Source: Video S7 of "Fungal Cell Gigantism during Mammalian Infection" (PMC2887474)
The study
The authors compare cells of different sizes of the encapsulated fungal pathogen Cryptococcus neoformans, from culture and from the lungs of infected mice, and test, among other things, how they interact with host phagocytic cells.

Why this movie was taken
It belongs to the live-imaging set with regular-size yeast, the comparison for movies made with much larger fungal cells. Macrophage-like RAW264.7 mouse cells were plated in a 96-well plate overnight, then mixed with C. neoformans (strain H99, serotype A, grown in Sabouraud medium) at 1 macrophage to 2 yeast. Single panel, greyscale transmitted light, no fluorescent marker, 20× objective, 37°C, 5% CO2. Pictures were taken every 2 min and are shown at 5 pictures per second (1 s of video = 10 min); many stored frames are repeats. No clock is printed, and the time since mixing at the first frame is not stated. Printed scale bar 50 µm. A white arrow is drawn in the first frame; the caption does not explain it.

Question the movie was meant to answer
What happens to the yeast and to the macrophages over time when they are kept together?

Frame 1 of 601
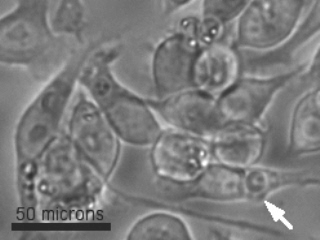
Two cell populations share this well: RAW264.7 macrophages, which engulf particles, and *Cryptococcus neoformans*, a budding yeast wrapped in a polysaccharide capsule. From other work, the capsule hinders phagocytosis unless antibody or complement coats it. Once swallowed, the yeast sits in a phagosome that acidifies and fuses with lysosomes, yet it often survives, buds inside, and may be expelled without killing its host or escape by lysing it. Filming regular-size yeast asks which of these fates follows, and how the macrophages fare.

Contact has already progressed to apparent uptake. The arrowed macrophage, spread and spindle-shaped, holds a sharply outlined round body about 10 µm across beside its paler nucleus, most likely a yeast in a phagosome; the clear rim could be capsule, vacuole space or both. Similar smaller bodies in neighbouring macrophages may also be yeast, but without a label some could be ordinary vacuoles or refractile granules. The capsule itself is nearly invisible in transmitted light.

Most macrophages are flattened and adherent, with long processes, so they look viable. A few are rounded and bright-edged; two of these contain band-like material that suggests mitosis, though loosened attachment or stress is possible. One still cannot show whether the arrowed yeast is alive; budding would.

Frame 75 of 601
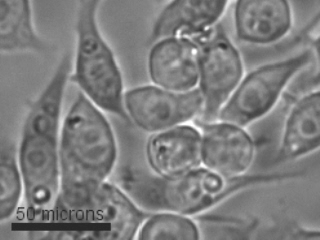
The macrophages stay motile and appear to carry their cargo with them, with no visible lysis. The arrowed cell shortens and broadens, then draws out a long process again, presumably by actin remodelling and adhesion turnover, while a round body of similar size, most likely the same yeast, remains associated with it. That body now lies at the cell's upper margin, against the rounded neighbours; a membrane marker would be needed to tell a shifted phagosome from early expulsion.

A second, smaller dark round body, faint at first, becomes sharp beside the probable yeast and moves with it. It could be a bud, but equally a vacuole or lipid droplet; it appears by gaining contrast rather than by growing out from the yeast, so budding remains untested.

Other macrophages also keep inclusions as they elongate and slide past one another; the upper-left one carries a ring-like compartment holding two or three dark bodies. The small refractile bodies among the upper cells are rearranged, but uptake is not resolved.

The earlier suggestion of mitosis weakens: the band in the upper rounded cell resolves into a compact dark inclusion, which the cell keeps as it flattens without dividing, and the lower one remains round and undivided, its band now diffuse.

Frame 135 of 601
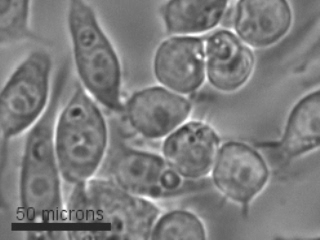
The arrowed macrophage still holds its probable yeast, and the case for early expulsion weakens: as the cell contracts and respreads, the round body moves in from the margin and sits beside the nucleus with cytoplasm around it, before ending near the edge again. Cytoskeletal pulling and cell shape probably shuttle the phagosome about. The body keeps roughly its size, with no clear bud; the small dark body nearby, already present earlier, could be a vacuole or lipid droplet, so fungal growth remains unshown.

Among the upper cells, the elongated macrophage touching the refractile bodies retracts and rounds up. Some of those bodies then overlie it, and it ends with a ring-like inclusion while fewer remain at the junction. This fits uptake, though particles resting on top would look similar.

The granular macrophage above the arrowed cell ruffles and shifts its dark inclusions but stays intact. Other macrophages migrate in and out, and I see no lysis.

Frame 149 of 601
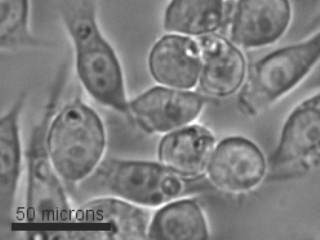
The arrowed macrophage holds on to its probable yeast as it respreads, drawing out a broad, thin sheet on the side away from the cargo. The round body shifts from bulging at the upper edge to lying in the cytoplasm beside the nucleus, consistent with a phagosome carried along as the cell changes shape. It keeps its size, and its brighter interior is probably a focus change. The small dark body stays close by without clearly growing or joining it, so I still see no budding.

The tapered macrophage above the granular one pulls in its point, becomes blunt, then draws out again with a ruffled edge, while the round cell to the right of the granular one withdraws its tail and bears only short surface projections. Another macrophage crawls in from the right behind a ruffling front, so adhesion and actin turnover remain active.

In the touching upper pair, refractile bodies now lie on both sides of the contact and the ring-like inclusion is less distinct. That weakens the uptake reading: particles may be trapped between or on the cells. No lysis is visible.

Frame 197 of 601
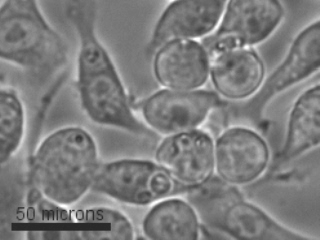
The arrowed macrophage still carries its probable yeast, with no sign of expulsion or lysis. It withdraws its broad sheet into a compact spindle while the round body stays beside the nucleus. A wider clear rim now surrounds that body, and the small neighbouring body looks paler and ring-like. Swelling of the phagosome or vacuole could do this, but both changes appear only at the end, so focus may explain them; budding remains unshown.

The macrophage crawling in from the right wedges between the clustered cells, then backs away and stretches out again, probably by reversing its actin-driven protrusion at contact.

The refractile bodies shift around the upper pair, at times overlying both cells, and end at the border with the macrophage above. This further weakens uptake: they are probably particles pushed about on cell surfaces.

The oval cell left of the arrowed one broadens, keeps its dark inclusion and loses its nuclear outline. Early mitosis or defocus could explain this; no division is seen.

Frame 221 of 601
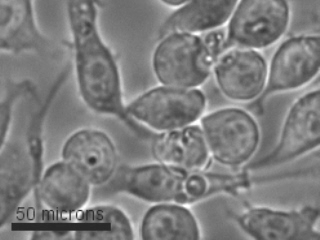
The macrophage left of the arrowed cell divides, which supports the early-mitosis reading over defocus. It stays large and rounded with no clear nuclear outline, then is quickly replaced by two smaller, touching round cells, as expected when an actomyosin ring splits the cell. The dark inclusion goes to only one daughter. If it is swallowed material, division leaves the sister without it, but its identity is unproven. So at least some macrophages in this co-culture still proliferate.

The arrowed macrophage keeps its probable yeast while extending a long process with a ruffled tip past its neighbours. The round body and its small dark companion shift together from beside the nucleus to the base of this process, and bulge at the narrow cell's edges, so expulsion is not shown. The slightly wider clear rim largely persists while the cell stretches and the body moves, so a real, small enlargement of body or phagosome becomes possible, though focus could still explain it. I see no bud.

Refractile bodies remain between the upper macrophages, while a ring-like one lies over or inside the lower right cell, leaving uptake unresolved. No lysis is visible.

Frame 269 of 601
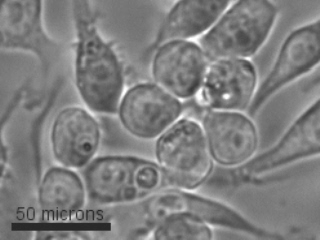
The round macrophage at the refractile cluster may be engulfing some of that material. The particles first gather at its border, then several bright and dark bodies lie within its outline and persist there, shifting around, while a bright clump stays at the contact with its neighbour. Actin-driven phagocytosis would explain this, but without a membrane marker particles on top of the cell cannot be excluded. The particles are only about half as wide as the arrowed body, so debris or small vesicles are as likely as yeast.

The arrowed macrophage withdraws its long process and becomes a compact oblong. Its probable yeast moves from a bulging edge back into the cytoplasm, again arguing against expulsion. The body and its rim look slightly wider than at the start, with the dark companion still beside it; internal detail varies with focus, and I see no bud.

The two daughters persist as separate cells, supporting completed division; only one keeps the dark inclusion, now in a clear-rimmed, vacuole-like space. Another macrophage crawls in beneath the arrowed cell, trailing a long tail. No lysis is visible.

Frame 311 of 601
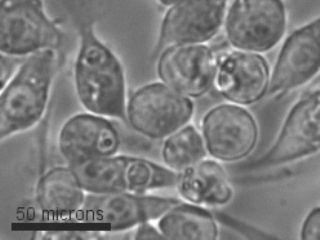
The granular macrophage beside the arrowed cell appears to divide. It stays large and rounded, then is abruptly replaced by two smaller touching cells, as cytokinesis would produce. Most of its conspicuous inclusions end up in the lower, irregular daughter, suggesting that division shares cargo unevenly. That daughter's lobed outline could be the surface blebbing common at cytokinesis; early damage is possible, and its later behaviour should tell.

The arrowed macrophage tapers toward the new daughters and keeps its probable yeast, without a clear bud. The body and its bright rim are now each about a tenth wider than at the start, roughly 1 µm, which could be fungal or phagosomal enlargement or a focus change. The small companion body fades from view.

The refractile material circulates within the round macrophage's outline, then straddles its border again with bright pieces outside, so surface attachment fits as well as uptake. The upper-left spindle macrophage keeps the ring-like compartment with dark bodies that it has carried from the first frame; small granules scatter around it for a while and then are less evident. No lysis is evident.

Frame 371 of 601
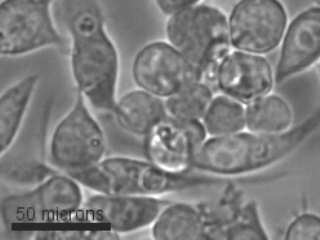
Two more macrophages divide, so the co-culture is still proliferating. The large round cell right of the arrowed one's upper neighbours first shows a central band of material, probably aligned chromosomes, then elongates, pinches and leaves two smaller touching cells. The round cell closer to the spindle macrophage splits earlier in the interval, also into two.

The granular macrophage's daughters change shape strongly but persist. Both carry inclusions and the lower one rounds up, so its earlier lobes were probably transient blebbing. The upper one briefly appears as a small, condensed body at their contact, then a full-sized granular cell is back within a picture or two. Two cells can still be made out there, one of them compact and strongly refractile. Rounding or lifting off the substrate fits this quick recovery better than death, though I cannot tell which daughter is which.

The arrowed macrophage stretches thin and keeps its probable yeast, without a clear bud; a small dark dot shows beside it again for part of the interval. In the upper-left spindle cell, the same compartment with dark bodies moves into the leading process; its contents do not visibly multiply, so yeast or vacuolar material remain equally possible. The refractile clump still straddles the round macrophage's border, leaving uptake unresolved.

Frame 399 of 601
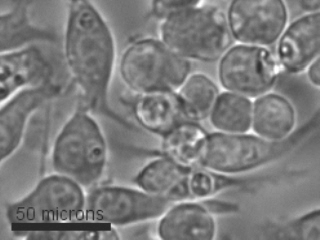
The shrunken, refractile macrophage above the arrowed cell is probably alive, which weakens my earlier suggestion of death: it flattens down beside its neighbour, spreads into a thin sheet, then contracts again into a compact granular ball farther along. Such reversible spreading fits active actin and adhesion. A neighbouring inclusion-bearing macrophage, possibly the other daughter of the granular cell, also rounds and becomes strongly granular, so stress in either remains possible.

The arrowed macrophage pulls in its long tail and shortens, keeping its probable yeast at the base of its remaining process. That body bulges in a clear rim, with paired dark contents at the end; a septum or bud is possible, but its size is similar and its inner pattern varies with focus, so neither growth nor expulsion is shown.

The round macrophage's cargo stays largely within its outline, then gathers at its contact with the right-hand spindle cell, which has rounded and now shows a ring-like inclusion there. Cell-to-cell transfer is conceivable, but I see no passage. No lysis is evident.

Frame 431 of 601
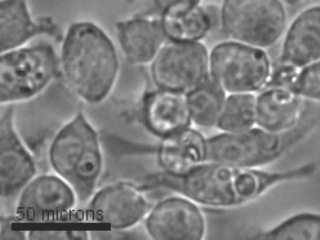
Another macrophage probably divides: the large, rough-textured cell above the cluster is abruptly replaced by two smaller neighbours early in the interval. The upper-left spindle cell later withdraws its tail, rounds up and loses its clear nuclear outline, keeping its dark cargo at one pole; that could be early mitosis, but so far only rounding is shown.

The arrowed macrophage broadens, then pushes out a process with a ruffled tip, enclosing its probable yeast in cytoplasm. The paired contents no longer show, so I would drop septum or bud as the better reading. A smaller ring-like body beside it could be a vacuole or second yeast.

The refractile material leaves most of the round macrophage's outline and collects at its border, with a bright ring now over or inside the adjacent small cell. This favours loosely held, surface-shuttled particles, though expulsion or transfer is possible. The upper compact granular cell spreads and contracts again, so it is probably alive. No lysis is evident.

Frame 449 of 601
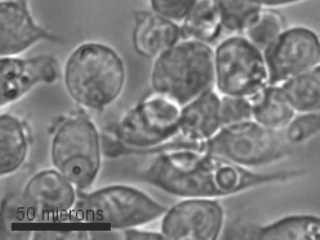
Another macrophage probably divides. The large rough-textured cell at the top of the cluster stays round for most of the interval, then is abruptly replaced by two smaller neighbours, though its cropped upper edge leaves some doubt. The cell above the former granular daughters enlarges and loses its nuclear outline, perhaps also entering mitosis. The upper-left former spindle cell becomes spherical but remains undivided, so mitosis is still unproven there.

At the site of the upper compact granular macrophage, a dark cell spreads to the left beneath a bright, sharply bounded body. This could be one cell around a large clear compartment, but a second cell resting on top fits as well. The lower compact cell stays bright over the gap above the arrowed cell, with straight lines now crossing it. They run in line with a long tail ending in a ruffled foot on one side and with the tapered end of the elongated macrophage on the other, so the tail probably belongs to that macrophage and passes beneath the compact cell.

The refractile particles move back across the round macrophage's border and overlap its interior. Such repeated return fits surface shuttling as well as uptake.

The arrowed macrophage keeps its probable yeast at about the same size, without a clear bud; its small ring-like companion becomes indistinct. No lysis is evident.

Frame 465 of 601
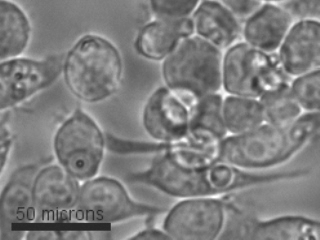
The macrophages mostly reshape around their cargo in this short interval, and no new division completes. The two compact refractile macrophages probably sit on top of their neighbours. Cell borders begin to show through the upper one, which slides onto the large smooth cell. The lower one rounds further into a strongly refractile ball against the arrowed cell, crossed by lines that continue the long tail beside it. That tail lines up with the tapered elongated macrophage on the far side and narrows into a stalk, so it is probably a process of that cell running underneath. Weakened adhesion would let a rounded cell perch like this; stress remains possible in both.

In the round macrophage, the refractile particles swing from the interior to its right-hand border, back in, then out again within a few pictures. Movement this quick and reversible suits loosely held surface material better than stable phagosomes, though cargo bulging with the cell edge is not excluded.

The upper-left sphere and the large smooth cell above the granular pair remain undivided. The large cell briefly shows a band, but it does not persist, so mitosis is unproven in both.

The arrowed macrophage's probable yeast, in a clear rim bulging at the upper edge, keeps its size without a clear bud. No lysis is evident.

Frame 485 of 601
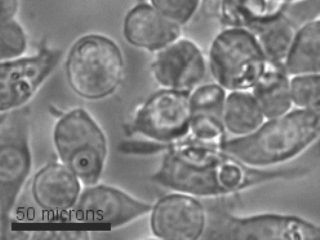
Two crowded macrophages probably divide. The large macrophage cropped at the far left is replaced by two smaller cells. The large smooth cell in the cluster briefly darkens centrally, then is suddenly smaller and crossed by an oblique border. A cleavage plane would fit, but an overlapping neighbour is possible and the daughters are not cleanly traceable. The upper-left sphere remains undivided.

The two compact refractile macrophages probably perch loosely on their neighbours: the upper shows a Y that matches the junction of cells beneath it. Some of the "granularity" I read as possible stress is therefore probably refraction. At the end the upper ball is gone from that junction and a ruffled, bright-centred cell lies to its left, presumably the same cell respread, while the lower one flattens.

The round macrophage's particles circulate within its outline for most of the interval, then return to its border, leaving uptake unresolved. The arrowed macrophage's probable yeast is unchanged, with no clear bud or expulsion. No lysis is evident.

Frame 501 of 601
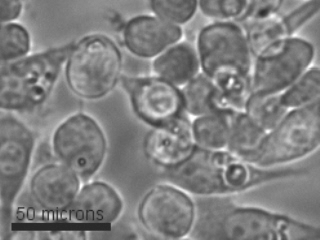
The elongated macrophage beside the arrowed cell retracts: the long tail that ran beneath the lower compact cell shortens and vanishes, and the elongated cell's tapered end draws back on the other side. Contraction and release of its rear adhesion would explain this. The lower compact cell, freed of the lines that crossed it, settles as a granular ball at the arrowed cell's end with a small sharp body inside, and is probably alive. The upper compact cell stays bright-centred over a darker cell, and a pointed process reaches from this stacked pair toward the upper-left sphere, which remains undivided.

The oblique border in the large smooth macrophage is followed by a pale cell wedging down between its neighbours, where a distinct extra cell then appears. This modestly supports division.

The refractile particles move to the round macrophage's lower border and end in an irregular patch squeezed beneath it. The patch has an outline of its own: it could be a lobe of the round macrophage pushed between its neighbours, or a small cell or fragment carrying the particles, so uptake stays unresolved.

The arrowed macrophage keeps its probable yeast, similar in size and without a clear bud; its darker interior is probably focus. No lysis is evident.

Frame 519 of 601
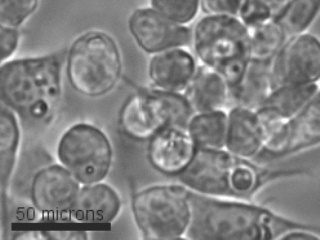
The round macrophage now appears to carry the refractile particles as its own cargo. The irregular patch beneath it is drawn up early in the interval, leaving a gap among its neighbours, as a retracting lobe of this macrophage would. The particles then move with the cell inside a smooth, continuous border, ending as a central ring-like body and a smaller one in a narrow lower lobe. This makes uptake more likely again, but their identity as yeast is unproven, and tight surface attachment remains possible.

The upper compact macrophage slides off a darker cell beneath it, supporting the perching interpretation; the pointed process toward the upper-left sphere belongs to that underlying cell. The round macrophage below the arrowed cell flattens and spreads against its neighbour.

The arrowed macrophage keeps its probable yeast in a clear rim, similar in size and without a clear bud. The upper-left sphere remains undivided, and no lysis is evident.

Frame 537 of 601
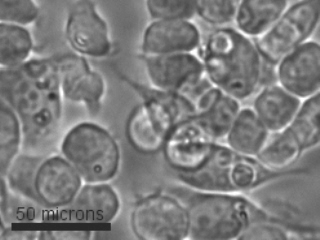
The upper-left macrophage that had stayed spherical finally divides, settling the question of early mitosis. It elongates and narrows near its lower end, then within a picture or so becomes two smaller cells, as expected of actomyosin-ring cytokinesis. It had been rounded for roughly 28 pictures, nearly an hour at 2 min each. The daughters bear short ruffles or blebs and respread, one drawing out processes beside the vacuole-rich macrophage. The refractile inclusion, in the position of the compartment this cell had carried since the start, stays with the upper daughter; a single body can only go to one side, and nothing shows whether it is yeast. Carrying it did not prevent division.

The round macrophage's ring-like cargo travels to its upper pole, with a second bright body close by, while its smooth border stays continuous around both. This adds support for uptake, although small refractile fragments remain outside at the adjoining cell contacts.

Neighbours' edges show through both compact macrophages as these shift, strengthening the perching interpretation. The arrowed macrophage keeps its probable yeast at similar size; lines inside it vary with focus, and I see no clear bud or lysis. A small ring-like body lies near it in the cytoplasm, separate from it.

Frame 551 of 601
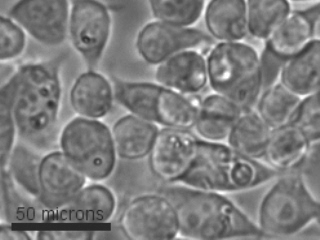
The upper-left daughters settle after cytokinesis: the inclusion-bearing one keeps its cargo and tapers toward its sister, which loses its ruffles and rounds up. Their brief thread-like connection could be a residual midbody bridge or simply renewed contact. The upper compact macrophage separates from the darker cell beneath it and becomes a smooth, less refractile neighbour, so its brightness came largely from perching rather than stress.

The round macrophage's second bright body moves to its left border, and the adjoining macrophage then shows a bright body just inside that contact. From other work, *Cryptococcus* can pass between macrophages, but this single late view cannot separate transfer from particles pinched at the junction. The ring-like cargo stays within the round cell.

A small cell below gains a transverse dark band, possibly metaphase chromosomes but equally an overlapping edge. Another macrophage moves in beneath the arrowed cell's withdrawn tail and spreads. The arrowed cell's probable yeast keeps its size, without a clear bud. No lysis is visible.

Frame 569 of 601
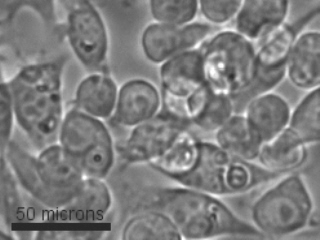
The refractile particles now behave as a loose cluster perched on the macrophages, so my renewed preference for uptake by the round macrophage looks wrong. The ring first straddles its border, facing the bright body in the adjoining cell. The pieces then gather as one clump above both cells, leaving the neighbour's interior smooth, before dropping back across the contact and over the round cell. Surface shuttling explains this more simply than transfer or repeated expulsion. The clump could be yeast, debris or a small cell remnant. The round cell's small dark inclusion stays put for most of the interval, so it may be truly internal.

The small cell's transverse band vanishes without division, favouring an overlapping edge over metaphase. Its pale neighbour now perches at a cell junction, whose Y shows through it, while the elongated macrophage beneath ruffles and slides toward the arrowed cell.

The arrowed macrophage keeps its probable yeast at similar size, without a clear bud. No lysis is visible.

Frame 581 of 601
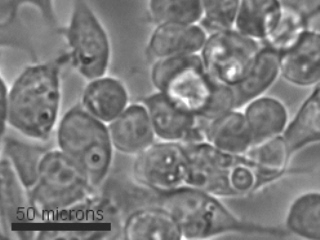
The pale perched macrophage rounds up on top of its neighbours and becomes strongly refractile. The Y-shaped border disappears from it, and it ends as a bright ball over a darker cell that has come in beneath. Contraction or reduced adhesion could raise it out of focus; death is possible, but I see no rupture. The underlying cell is probably the elongated macrophage that had been sliding toward the arrowed cell. The compact ball at the arrowed cell's left end flattens into the vacated space, with bright granules inside, which again supports viability.

The refractile particles drop to the round macrophage's left and lower borders, run along that edge, then reappear as two lumps within its outline. This repeats the surface shuttling without proving or excluding uptake. The angular macrophage at lower right rounds and moves away.

The arrowed macrophage retains its probable yeast in a clear rim, at similar size and without a clear bud. No lysis is visible.

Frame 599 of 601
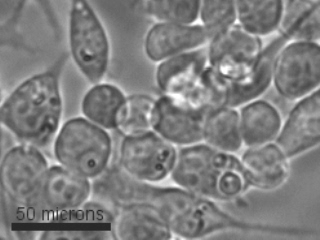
Crowding and adhesion keep rearranging the macrophages. The compact macrophage at the arrowed cell's left end settles and rounds out, and its bright granules become three sharply dark bodies held within its outline as it comes into focus. These are probably internal, and each is well under half the width of the arrowed body, so vacuoles, granules or bud-sized yeast all fit. As it moves in, its upper neighbour turns pale and overlaps adjoining cells, probably because it is lifted off the substrate.

The strongly refractile ball loosens into an irregular patch, with its neighbours' borders showing through it. This fits perching better than death, though a dying cell is not excluded. The refractile particles leave the round macrophage's lower border and return, so uptake stays unresolved. The elongated macrophage beside it sends out a long process.

The arrowed macrophage withdraws its taper and keeps its probable yeast to the end. One or two small ring-like bodies stay near it in the cytoplasm; they are separate from it, so not a clear bud, though a detached daughter cannot be excluded. The macrophages multiplied while this cargo was not expelled and no lysis was evident. The body and its rim end about 1 µm wider than at the start, too little to prove fungal growth; whether the yeast is alive remains unknown.

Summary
RAW264.7 macrophages engulf particles into phagosomes. *Cryptococcus* can survive there, bud, be expelled or lyse its host. A new picture comes every three stored frames, so the film holds about 200 pictures: 6.7 h at 2 min each. The same footage is also deposited as Video S6, captioned 5 min per picture, which would make it about 17 h. At frame 1 the arrowed macrophage already holds a round body, probably a yeast, so its uptake preceded filming. The cell spreads, contracts and sends out processes (221, 431), shifting this body between its nucleus and its edge. It keeps the body to 599, with no clear bud or expulsion.

Other macrophages proliferate: the left cell divides by 221, the granular cell by 311, two more by 353, others probably at 401, 447 and 485, and the long-spherical upper-left cell at 521–525. Crowding increases, and some cells perch on neighbours, whose borders show through them. Their refractility mostly proved reversible and need not mean stress or death. Refractile particles shuttle over and between cluster cells, so their uptake stays unresolved. I saw no lysis.

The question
The movie answers this partly. For the macrophages it is fairly clear: they stay motile, many divide, and none visibly lyses. For the yeast, the evidence rests mainly on one probable yeast, about as wide as free yeasts in Video S5 if the two are scaled alike, and retained at 1, 221, 431, 519 and 599. Its viability is unknown. A dark companion body (35–297) and small ring-like bodies (423–441, from about 495 to 599) lie beside it; they could be vacuoles, droplets, second yeasts or detached buds. The refractile particles are only about half its width. The movie shows no unambiguous engulfment or cell-to-cell transfer. Video S6's caption mentions macrophage fusion; I saw cells touch and overlap but none clearly merge. Killing, phagosome acidification and later fates cannot be judged without labels or longer filming.

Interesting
1. At division, one daughter keeps the dark body at 221, and another the refractile body at 525, probably in a compartment carried since frame 1. A single body must go to one side, so these cases show no active sorting; the granular cell at 311, with several inclusions, is the more telling one. In another macrophage line, yeast were shared more unevenly than chance, through phagosome fusion (PMC2535564). Whether this cargo is yeast is unknown; labelled yeast and lineage tracking would test it.

2. The arrowed body slowly enlarges. By the printed bar its edge goes from about 9.8 to 11 µm and its bright rim from 11.7 to 12.4–13 µm, mostly by 270–340, so body and rim widen together. Yeast growth, capsule growth or phagosome swelling could explain it, but so could focus, since the change is about two picture elements; confidence is low. Absolute sizes are uncertain too: Video S6's caption gives a 100 µm field, while the bar implies about 160 µm. Anti-capsule antibody on fixed, permeabilised cells, plus live membrane-marker z-stacks, would separate these.

3. The arrowed macrophage is never seen to divide while neighbours do. A large yeast might delay its cycle, but one cell may do this by chance; confidence is very low. In other work serotype A strains slowed macrophage proliferation over 2–3 days (PMC3291658). Division rates should be compared among cells with live yeast, killed yeast, beads or no cargo, using a cell-cycle reporter.

